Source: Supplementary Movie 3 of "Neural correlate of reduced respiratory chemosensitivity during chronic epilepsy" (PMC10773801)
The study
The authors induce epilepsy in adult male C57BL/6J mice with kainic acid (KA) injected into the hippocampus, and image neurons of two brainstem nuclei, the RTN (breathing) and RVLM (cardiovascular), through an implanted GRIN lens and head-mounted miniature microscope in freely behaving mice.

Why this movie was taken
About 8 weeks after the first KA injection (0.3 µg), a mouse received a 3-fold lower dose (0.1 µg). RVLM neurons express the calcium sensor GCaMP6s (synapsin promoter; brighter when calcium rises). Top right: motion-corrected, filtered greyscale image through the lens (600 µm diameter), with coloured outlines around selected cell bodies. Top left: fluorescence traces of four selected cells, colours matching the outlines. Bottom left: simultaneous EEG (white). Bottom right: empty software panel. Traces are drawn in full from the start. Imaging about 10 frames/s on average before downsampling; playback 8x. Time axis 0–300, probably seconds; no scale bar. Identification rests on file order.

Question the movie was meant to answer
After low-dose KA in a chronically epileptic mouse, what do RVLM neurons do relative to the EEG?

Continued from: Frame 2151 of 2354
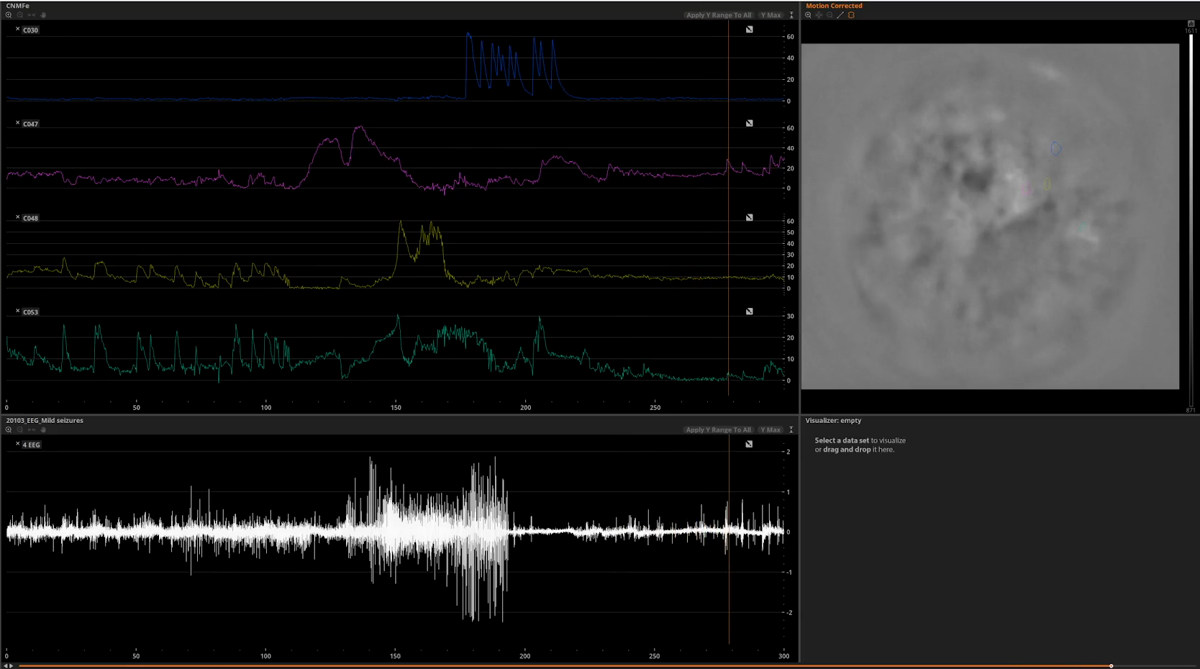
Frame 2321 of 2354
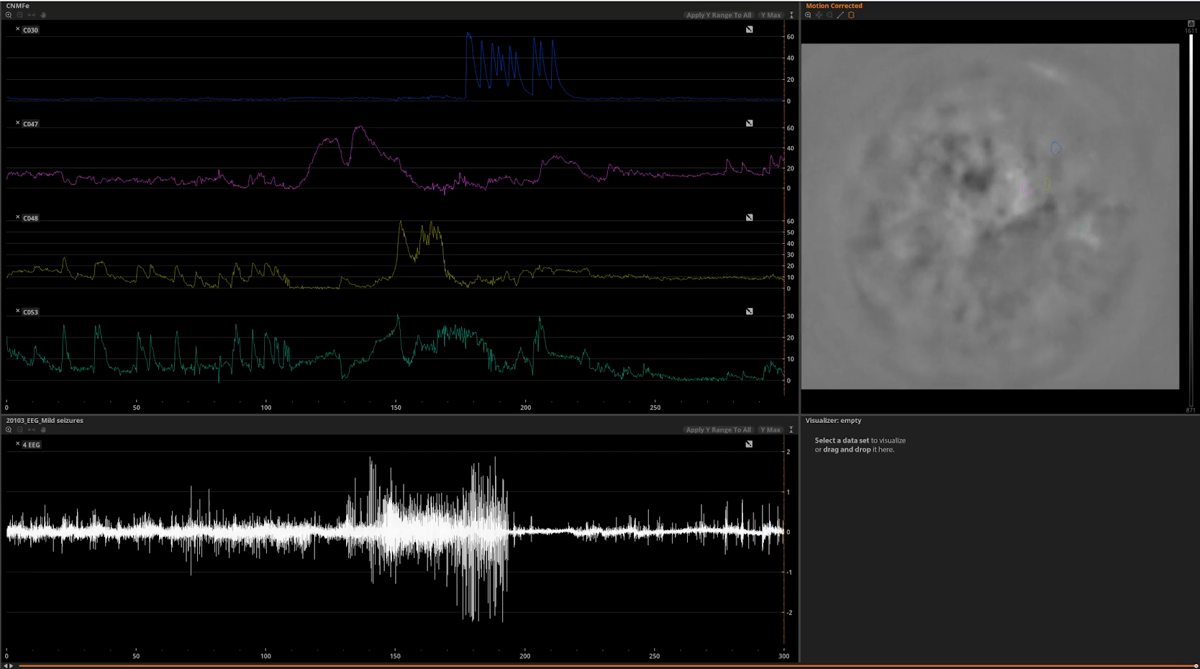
The RVLM is emerging from its postictal lull, with C047 and the wider tissue becoming active again. After the event near 278, C047 shows another small transient near 284, which C053 barely follows. From about 292 both rise: C047 reaches about 32 near 294.6, sags to 23 and ends near 30, while C053 reaches about 8 and falls back to 5. Tissue brightens broadly at the same time, so neuropil calcium probably contributes to these small signals; C048 shows only a tiny bump. The levels stay well below C047's seizure peak.

The EEG also regains scattered larger deflections, so returning arousal is plausible, though isolated postictal discharges are not excluded. C030 stays silent.

Over the whole recording the four cells show no single RVLM response. C047 rises before the EEG seizure, tissue-wide brightness climbs with its onset and fades before its end, and C030 joins late and outlasts it. C048's surges follow tissue displacement, so they cannot be placed in the sequence. One seizure cannot establish what drives this order.

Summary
The RVLM sets sympathetic drive to heart and vessels, and seizure activity probably reaches it through polysynaptic limbic and hypothalamic routes. GCaMP6s reports its neurons' firing through calcium, blurred by slow decay. Before the seizure (0–109 s), C048 and C053 brightened together in brief episodes, but the larger ones came with shifts of the tissue under the lens. From about 110 s the tissue became still, and C047 climbed from about 112 s, before large EEG deflections began near 130–131 s. It dipped near 129 s, partly through displacement, peaked near 136 s and declined. Brightness across the field rose with EEG onset, roughly doubled by 157 s, and then fell while the discharge continued, ending below its pre-seizure level. C048's surges at about 150–155 and 158–168 s coincided with renewed displacement. C030 ignited near 177 s as the largest EEG deflections developed, and burst repeatedly. The EEG discharge stopped near 193 s, but C030 continued until about 211 s, and C047 rose again near 205–229 and 232 s. A lull followed until about 278 s, when C047 and the wider tissue showed small renewed activity.

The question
The movie answers this partly. Around one EEG seizure, RVLM activity comes in stages, neither all at once nor spike-for-spike with the EEG. Frame 1066 shows C047 already raised at EEG onset, frame 1186 shows brightening across the tissue, frame 1411 shows C030 igniting, and frame 1556 shows it bursting after the discharge ended. Frame 2321 shows only weak late activity. Frames 1211 and 1271 show C048's surges, but displacement prevents a firm reading. One seizure, four selected cells and no control recording cannot show that kainate or the seizure drove the changes, and the movie alone cannot compare latency with other doses. Cell types, blood pressure, breathing and behaviour are unknown, and the file label reads "Mild seizures".

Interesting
C047 rises about 18 s before clear EEG discharge, just as the tissue becomes still. This could reflect a deep focus the EEG misses, with behavioural arrest, a pre-seizure autonomic change, or simple rest. The timing is clear, and stillness rules out displacement, but the link is uncertain. Repeated seizures with hippocampal depth electrodes, video and blood pressure telemetry would test whether the lead recurs.

C030 goes from silence to bursts about 2–5 s apart, outlasting the EEG discharge by about 17 s. I am confident of the bursting, because its soma and neurite brighten in place while the rest of the field barely changes. Local bursting, persistent deep seizure activity or a blood-gas reflex could sustain it. Cell-type-specific GCaMP, recordings of breathing and oxygenation, and silencing of candidate inputs would help separate these.

The tissue-wide signal peaks about 25 s after EEG onset, before the largest EEG deflections, and undershoots afterwards. Neuropil and out-of-focus calcium is the likeliest source, though blood volume could contribute. C048 and C053, in contrast, follow tissue displacement closely: shifts measured far from the cells correlate at about 0.7–0.9 with both traces before the seizure and at about 0.9 with C048's surges. Movement-related firing may lie underneath. A structural reference label, accelerometry and a calcium-insensitive control would separate firing, movement and blood volume.

